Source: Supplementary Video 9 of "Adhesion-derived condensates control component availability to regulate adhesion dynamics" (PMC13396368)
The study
The authors study tensin 1 (TNS1), an adaptor protein linking integrins to the actin cytoskeleton, in cultured human osteosarcoma (U2OS) cells. They look at where it sits in the cell, including focal adhesions, the cytoplasm and round cytoplasmic bodies they call condensates, and at what controls this.

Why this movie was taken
It belongs to a set testing oxidative stress and stress-activated kinases, alongside movies of untreated cells and of cells given sodium arsenite alone. Here, U2OS cells with doxycycline-inducible GFP-TNS1 were pre-treated for 60 min with Doramapimod (p38), Trametinib (MEK1/2, upstream of ERK) and MK2206 (AKT), 5 µM each, before arsenite. One panel, one channel: GFP-TNS1, apparently shown in a false-colour intensity scale (dark blue/purple low, white high; no key is given). Live spinning disk confocal, 61 frames, 1 min apart; printed clock 00:00 to 01:00, read as hours:minutes. The exact moment of arsenite addition relative to 00:00 is not stated. Scale bar 20 µm.

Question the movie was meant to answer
With these kinases inhibited, what happens to the distribution of GFP-TNS1 between the round bodies and the cytoplasm during an hour of arsenite treatment?

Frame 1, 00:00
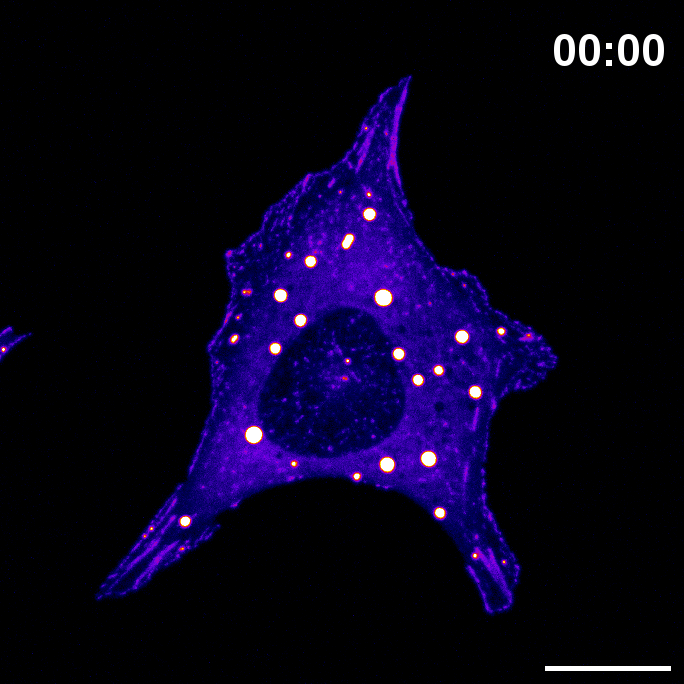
Tensin 1 couples the cytoplasmic tails of integrins to actin, and in this U2OS cell GFP-TNS1 is split between three pools: adhesions, a diffuse cytoplasmic pool and dense round condensates. The adhesion pool forms streaks in the three cell extensions and small patches along the edge, where the cell grips its substrate. The diffuse pool fills the thick cytoplasm around the nucleus and is largely excluded from the nucleus; the specks over the nucleus may lie on the cell surface above or below it.

About twenty prominent condensates, the largest nearly 3 µm across, are scattered through the cytoplasm, with smaller ones toward the periphery. Their roundness fits liquid-like bodies shaped by surface tension, and an elongated one above the nucleus could be two droplets touching or fusing. Induced expression probably favours such large bodies.

Arsenite causes oxidative stress and activates stress kinases, and phosphorylation can dissolve condensates in other systems. Here p38, MEK–ERK and AKT signalling has been blocked for an hour beforehand, so the test is whether arsenite can still shift TNS1 between condensates and cytoplasm. At this point the condensates are intact and the cell is well spread. Their centres look saturated, so size and cytoplasmic signal will be safer readouts than condensate brightness.

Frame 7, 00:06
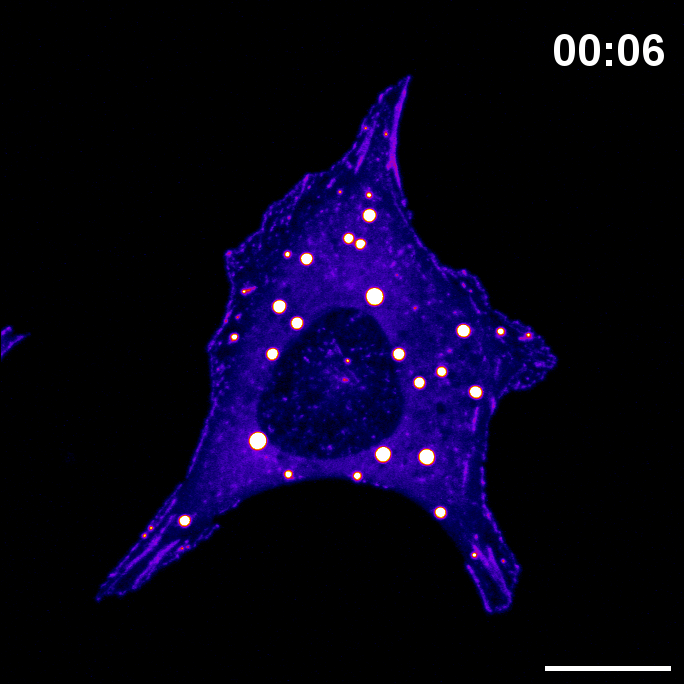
TNS1 stays in its condensates through these six minutes: the large bodies remain round and about the same size, with no sign of dissolving. The diffuse cytoplasmic pool does not rise and may be slightly dimmer, but bleaching or a small focus change could explain that. The result fits blocked kinase signalling protecting the condensates, but it is too early to say, since the time of arsenite addition is unknown.

The elongated body above the nucleus was two condensates, not a fusion: they shift around each other, sometimes appearing joined, and end about 2 µm apart. They may have overlapped at different heights, or their surfaces or internal viscosity may resist merging.

Other condensates wander up to about 2 µm through the cytoplasm, probably jostled by cytoskeletal activity and flow. Adhesion streaks in the three extensions and the cell outline hold steady, so TNS1 remains at adhesions and the cell keeps its grip.

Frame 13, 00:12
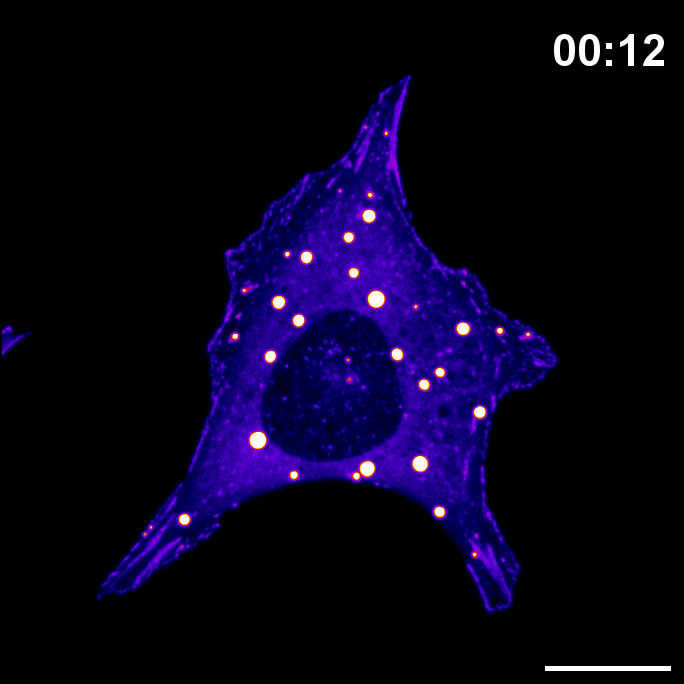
TNS1 still stays in its condensates at 12 minutes: the large bodies keep their size and roundness, none disappears, and the diffuse cytoplasmic pool shows no clear rise. This does not yet show that blocked kinase signalling holds TNS1 in place, because in the arsenite-alone movie the condensates are also almost intact by this clock time.

The condensates are intact but mobile. One of the pair above the nucleus jumps about 4.5 µm toward it within the first minute, then wanders back and forth in steps of up to 3 µm, leaving the two almost 6 µm apart. Such an abrupt move suggests transport or a cytoskeletal push rather than simple diffusion. Its brief elongation at 00:09 could be deformation or movement during the exposure.

Below the nucleus, a large condensate drifts about 3 µm and comes to rest against a small one near the concave edge. By 00:12 they touch but remain distinct, so contact has not yet produced fusion.

Adhesion streaks and cell outline persist, so the cell remains attached and spread.

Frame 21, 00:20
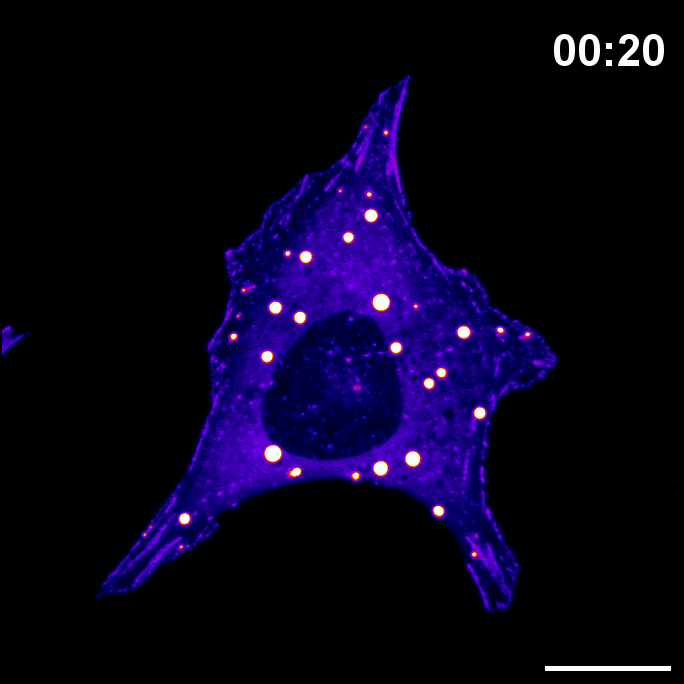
TNS1 remains condensed, and at least one pair of condensates now appears to fuse. A medium condensate above the nucleus, probably the one that jumped earlier, is separate from its larger neighbour at 00:13 and gone by 00:15. The neighbour is then slightly elongated and soon round again, as expected if surface tension relaxes a merged liquid droplet. Its slight growth fits the added volume, though loss of the smaller body from the focal plane cannot be excluded. Resistance to merging is therefore not general.

Contact alone is not enough, however: the touching pair near the concave edge separates between 00:17 and 00:19, ending about 4 µm apart. Over the same period, the largest condensate at the lower side of the nucleus moves over 2 µm, then pauses, again suggesting intermittent cytoskeletal pushing or flow.

The lost body is better explained by coalescence than dissolution, since the others keep their size and the diffuse pool does not clearly rise. Adhesions and cell shape hold.

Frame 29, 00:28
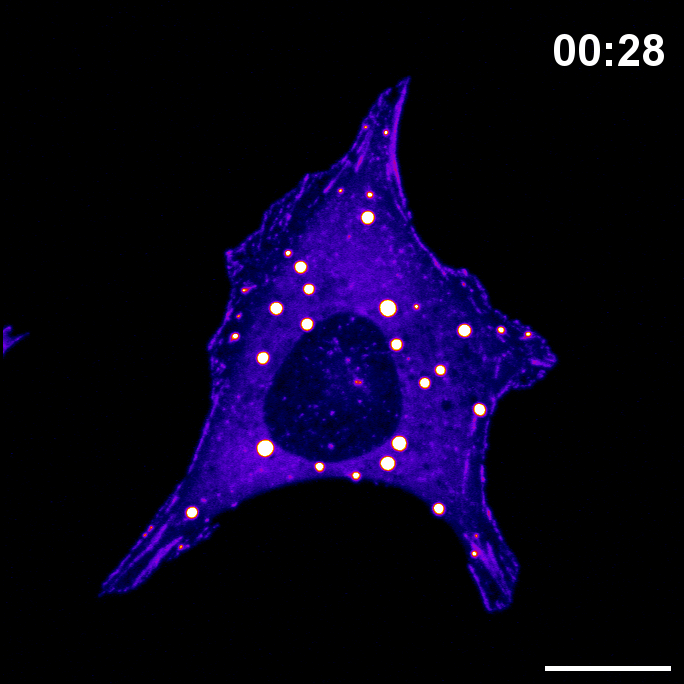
TNS1 is still held mostly in its condensates at 28 minutes: the large bodies can be followed throughout and stay within about 5% of their starting area. The diffuse pool has begun a slow, sustained rise, to about 5–8% above its starting level, so a little TNS1 may be leaving the condensates. If arsenite is already present, it has not driven the large-scale release seen by this clock time in the arsenite-alone movie.

Two large condensates beside the lower nucleus approach from about 5 µm apart, nearly touch by 00:21 and overlap at 00:24. They then swing around each other and separate again by 00:28, each about as large as before. Most likely they passed at different heights, or touched without their interfaces breaking, so close encounters still rarely end in fusion.

Another condensate, in the cytoplasm toward the upper extension, apparently travels almost 10 µm toward the nucleus between 00:22 and 00:23, then almost stops. If it is the same body, that burst is too fast for diffusion of such a large object through crowded cytoplasm, and suggests motor-driven transport or cytoskeletal pulling, though neither is labelled.

Adhesions and cell outline hold.

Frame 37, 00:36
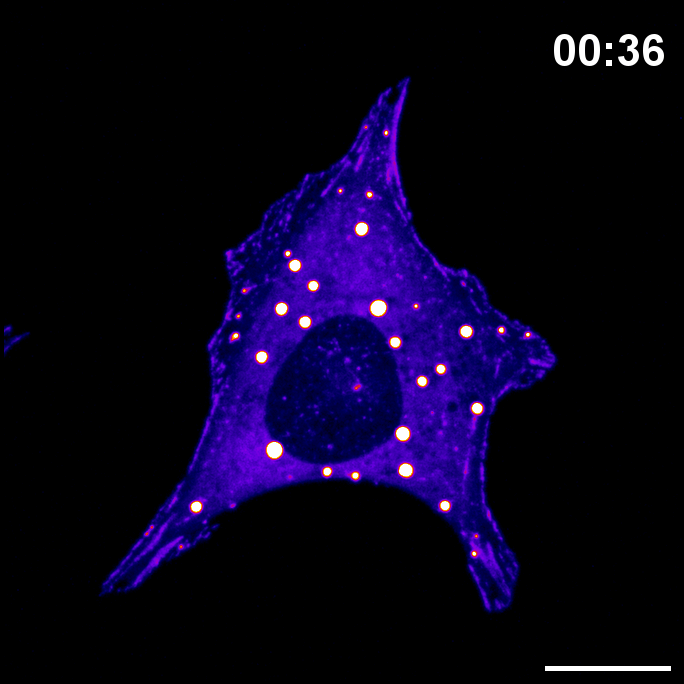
TNS1 remains mostly condensed at 36 minutes: every large condensate present at 00:28 is still there, typically about 5% smaller in area than at the start, while the diffuse pool has crept up by about a tenth. Release is slow and partial at most, although this movie alone cannot credit the inhibitors for that.

The two large condensates beside the lower nucleus meet again. They overlap as a two-lobed body at 00:30, sit side by side at 00:31 and 00:32, then part within a minute to over 6 µm between centres, both still round and about equally large. The overlapping outlines mean that passing at different heights remains possible, but true contact without coalescence is equally so, perhaps because of a surface layer, high viscosity or a thin cytoplasmic gap.

Their abrupt parting again suggests cytoskeletal forces. The largest condensate near the opposite lower side of the nucleus also moves in bursts of 2–3 µm, then lingers. Adhesions and cell outline hold.

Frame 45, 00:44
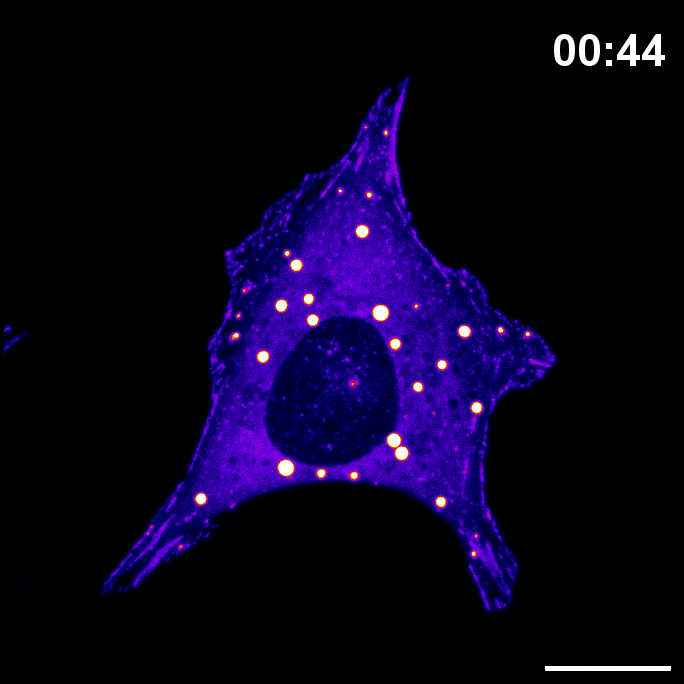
TNS1 stays largely in its condensates through 44 minutes: every large body from 00:36 can be followed. The slow shift continues, however. The diffuse pool is now roughly 15% above its starting level and most large bodies have lost a little area, typically about 9%. If arsenite is acting, TNS1 is leaking out only slowly here.

The two large condensates beside the lower nucleus come together a third time. They close from about 6 µm between centres to about 3.5 µm by 00:40, hold roughly that spacing until 00:43, then touch at 00:44 with both outlines still distinct. Repeated meetings suggest they share a confined region next to the nucleus. Whether this contact leads to fusion cannot yet be judged, since earlier ones did not.

The largest condensate, on the opposite lower side of the nucleus, ends about 3.5 µm further along the nuclear margin after forward and backward steps of up to 2 µm, and the nuclear outline narrows slightly. Cytoskeletal forces or flow around the nucleus probably move these bodies. Adhesion streaks and cell outline hold.

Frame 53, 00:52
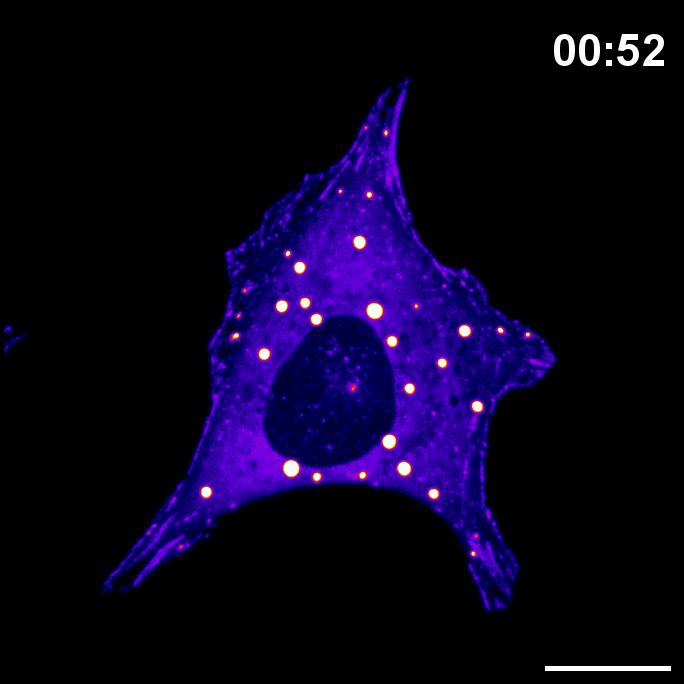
TNS1 is still held mainly in its condensates at 52 minutes: every large body from 00:44 remains and is round, and median size changes little in this interval. The diffuse pool holds at about 15–20% above its starting level. The distribution has therefore shifted slightly toward the cytoplasm but not collapsed.

The third meeting beside the lower nucleus also ends without fusion. The two condensates are still in contact at 00:46, separate by 00:47, nearly touch again at 00:50 and end nearly 5 µm apart, both about as large as before. Repeated contact therefore does not make this pair coalesce.

Mobility depends on where a condensate sits. Several bodies in the thick central cytoplasm drift 1–2 µm toward the nucleus, including those at the bases of the two lower extensions, whereas the condensates near the edge and in the extensions, mostly small, barely move. Peripheral ones are probably trapped in dense actin or tethered near adhesions, while inward cytoplasmic or actomyosin flow may carry the central ones. The upper nucleus narrows slightly, perhaps from the same forces, while adhesions and cell outline hold.

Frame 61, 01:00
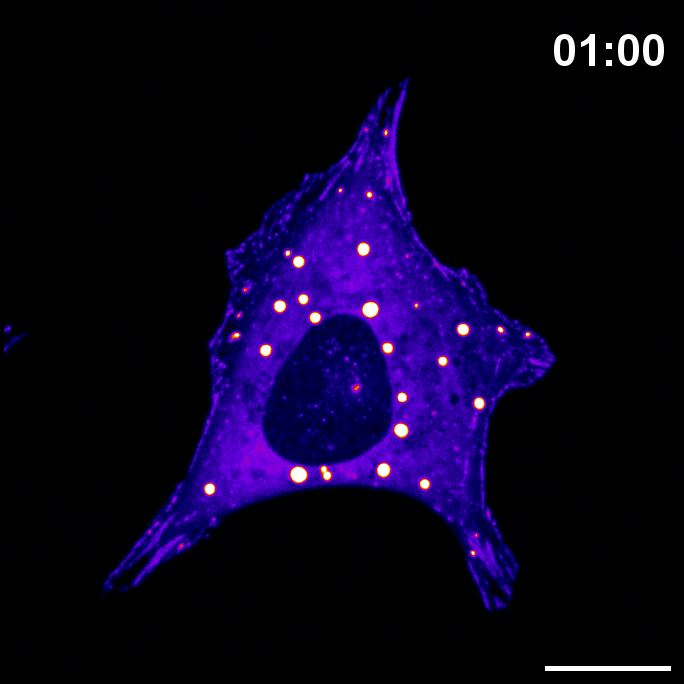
TNS1 finishes the hour mostly still in its condensates: the large bodies from 00:52 remain round, with a median loss of about 9% of their starting area, while the diffuse pool has risen by about a fifth. The rise is probably slight release, since adhesions and the nuclear region do not brighten, though cell thickening could contribute. In the arsenite-alone movie, total condensate area falls to about a third and the cytoplasm brightens far more. That contrast fits kinase activity being needed for most of the release, but pooled inhibitors cannot say which kinase matters.

The large pair beside the lower nucleus approaches a fourth time, to about 3.5 µm between centres at 00:53, then parts to about 7 µm without touching. Below the nucleus, a small condensate crosses roughly 6 µm between 00:58 and 00:59 to meet another, a burst that again suggests active transport or pulling. At 01:00 they still touch as a two-lobed body, so fusion is unresolved.

Adhesion streaks and cell outline persist, so TNS1 also stays at adhesions.

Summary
Tensin 1 links integrins to actin. In this cell GFP-TNS1 is shared between adhesion streaks, a diffuse cytoplasmic pool and round condensates. With p38, MEK–ERK and AKT signalling inhibited, this partition largely holds from 00:00 to 01:00. Eighteen large condensates become seventeen, and the one loss, between 00:14 and 00:15, is best explained by fusion with a neighbour. The rest stay round but typically lose about 9% of their area, while the diffuse pool slowly rises by about a fifth, mostly after 00:20. A little TNS1 is therefore probably released.

The condensates are stable but not still. Two beside the lower nucleus meet around 00:24, 00:30–00:32 and 00:44–00:46 without merging and approach again at 00:53. Others move in bursts of about 6–10 µm within one minute (00:22–00:23, 00:58–00:59), probably by cytoskeletal pulling or transport; stress granules, a different kind of condensate, travel along microtubules in similar stop-and-go fashion [PMC3132543]. Adhesion streaks persist, and the cell stays spread and attached.

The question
With the kinases inhibited, most GFP-TNS1 stays in the round bodies, with only slight shrinkage and a modest cytoplasmic rise; 00:00, 00:28 and 01:00 show this best. The companion movies give the contrast. With arsenite alone, total condensate area falls to about a third and the cytoplasm brightens by roughly 65–80%, starting after about 00:10. In the untreated cell, condensate area is unchanged and the cytoplasm dims by nearly a fifth, as bleaching would do, so the small rise here is unlikely to be drift common to all movies. This fits the inhibitors strongly reducing, but not abolishing, release. The causal question remains partly open: each movie shows only one or two cells, the time of arsenite addition is unknown, three pooled inhibitors cannot identify the kinase, and the movie does not show that the pathways were blocked. Intensities are read from a display scale with saturated condensate centres, and cell thickening could add to the cytoplasmic rise.

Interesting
1. Large condensates touch repeatedly yet rarely fuse (00:30–00:32, 00:44–00:46). In the untreated cell, too, a pair stays in contact for several minutes before merging at 00:27, so slow coalescence is not peculiar to this treatment. A surface layer, high viscosity or intervening cytoskeleton could keep them apart. The separations are clear, but true contact is less certain. Fast z-stacks, FRAP and actin or membrane co-labelling would test this.

2. Condensates near the bases of the upper and two lower extensions end about 5–6 µm closer to the nucleus, while small peripheral ones barely move. A condensate in an extension of the untreated cell also moves inward, by about 8 µm, so the drift does not need arsenite. Inward actomyosin flow with peripheral tethering could explain it. The motion is clear but the cause is a guess. Imaging actin and microtubules, then applying blebbistatin or nocodazole, would separate the mechanisms.

3. The nucleus narrows by about a tenth, from about 21 to 19 µm, mostly in its upper part, and dark gaps open between streaks at the extension tips by 01:00. Contractility or cell thickness may be changing. I am moderately sure of the narrowing, less of the gaps, since focus or rotation could contribute. Nuclear volume imaging and traction microscopy, with and without arsenite and inhibitors, would test it.

